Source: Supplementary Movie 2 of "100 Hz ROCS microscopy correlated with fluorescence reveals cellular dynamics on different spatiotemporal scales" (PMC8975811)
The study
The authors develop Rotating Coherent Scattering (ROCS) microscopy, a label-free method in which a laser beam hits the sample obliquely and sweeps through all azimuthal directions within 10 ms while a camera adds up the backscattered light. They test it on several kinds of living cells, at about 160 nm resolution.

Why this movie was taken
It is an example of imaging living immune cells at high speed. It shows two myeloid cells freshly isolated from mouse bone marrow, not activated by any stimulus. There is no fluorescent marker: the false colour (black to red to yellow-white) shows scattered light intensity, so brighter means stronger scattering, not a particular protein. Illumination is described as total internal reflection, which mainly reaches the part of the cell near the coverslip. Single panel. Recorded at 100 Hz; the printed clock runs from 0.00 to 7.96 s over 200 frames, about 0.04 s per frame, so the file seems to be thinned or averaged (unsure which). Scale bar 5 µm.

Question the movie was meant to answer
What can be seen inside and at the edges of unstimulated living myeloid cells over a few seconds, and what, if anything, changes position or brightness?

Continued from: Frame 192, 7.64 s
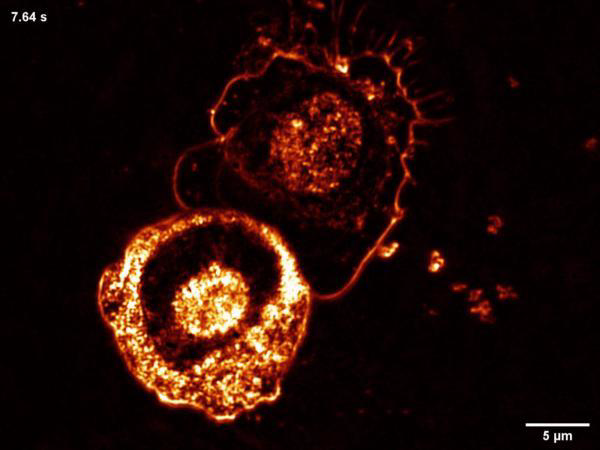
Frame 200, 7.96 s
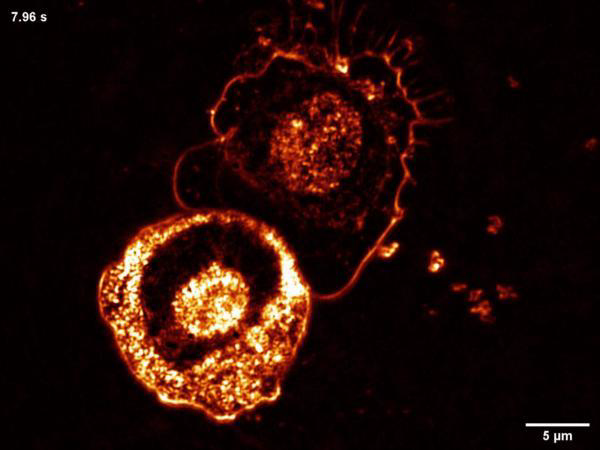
The lower cell's granules keep jostling in their cages to the end. The space inside its angular corner still holds a faint particle but remains granule-poor, and its membrane holds. In the side bulge, dots brighten again but stay sparser in the half nearer that corner.

Over eight seconds the lower cell shows fast granule motion at its periphery around a much stiffer centre: the core and the clusters beside it keep over 80% of their fine pattern from first to last, the rim less than a third. The margin has not been entirely still. The bulge widened by 0.2 to 0.3 µm toward the angular corner, mostly in the first two seconds, then held, and its far half gained granules. The upper cell's speckle and spikes hold, but its lobe beside the lower cell crept out steadily by about 0.13 µm, and particles in its thin lobes moved about 0.25 µm in 0.3 s throughout.

These unstimulated cells are therefore quiet but not static at their edges. In Jurkat T cells, ATP depletion slows intracellular motion (PMC7514293), whereas beads in other cells moved mainly by thermal forces (PMC2737638); which dominates here is untested.

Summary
Unstimulated myeloid cells keep vesicles moving in fluid peripheral cytoplasm around a much stiffer centre, while their edges change slowly. In the lower cell, probably of the granulocyte lineage, the rim and broad granular region lose about half their fine pattern within 0.4 s. The core and nearby clusters keep over 80% of theirs from 0.00 to 7.96 s, and the granule-poor annulus stays clear. The side bulge widens toward the angular corner by 0.2–0.3 µm, mostly in the first two seconds, then holds. Its far half gains granule scattering between about 2.7 and 3.9 s as the neighbouring rim dims; the half nearer the corner stays sparser and is mostly dark from about 4.60 to 5.64 s. One particle sits near the bulge's outer membrane from about 0.5 to 3.2 s before leaving. A space inside the angular corner stays granule-poor throughout and is clearest from about 5.8 to 7.4 s. The upper cell, perhaps monocyte- or macrophage-like, keeps its central speckle and spikes in place, but particles wander inside its thin lobes, and one lobe creeps outward by about 0.13 µm. Thermal and active forces could both drive the jostling. Height above the glass and interference also alter brightness, so flicker alone does not measure travel.

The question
The movie answers this partly. Inside the lower cell, granule-like particles, a granule-poor annulus and a bright core are visible; the upper cell shows a speckled centre, smooth membrane lobes holding a few mobile particles, and thin spikes. Peripheral granules and lobe particles change position continually; isolated lobe particles move about 0.25 µm in 0.3 s. Comparing 0.00 with about 2.4 s shows the bulge widening, and comparing 0.00 with 7.96 s shows the upper cell's lobe slightly farther out, while the angular corner and spikes stay in place. Directed transport is not evident. The movie does not identify organelles, separate sideways from axial motion, or reveal what powers it.

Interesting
First, the side bulge grows, stops and then gains granules in one half. This resembles a small bleb: in other cells, blebs form where membrane leaves the cortex and stall as a new cortex assembles (PMC3989058), and cytoplasm is more fluid in expanding blebs than in retracting ones (PMC7817837). Confidence in the growth is high, in the bleb reading low to moderate. Labelled membrane and actin, with longer recording, would test it.

Second, the annulus stays free of visible granules around a core that changes only slowly. This could be a ring-shaped nucleus, frequent in mouse neutrophils (PMC1310526), around packed granules; or the core could be the nucleus. Similar bright centres in dark zones appear in most cells of another recording from the study, so a shared shape over the glass is also possible. A live DNA dye with confocal sectioning would decide.

Third, one bulge granule moved only about 40 nm around its site for nearly three seconds while neighbours roamed. A tether or tight cage would explain it. Confidence in the confinement is high, in its cause low. Tracking many granules, with actin inhibition and ATP depletion, would separate tethering, caging and active motion.

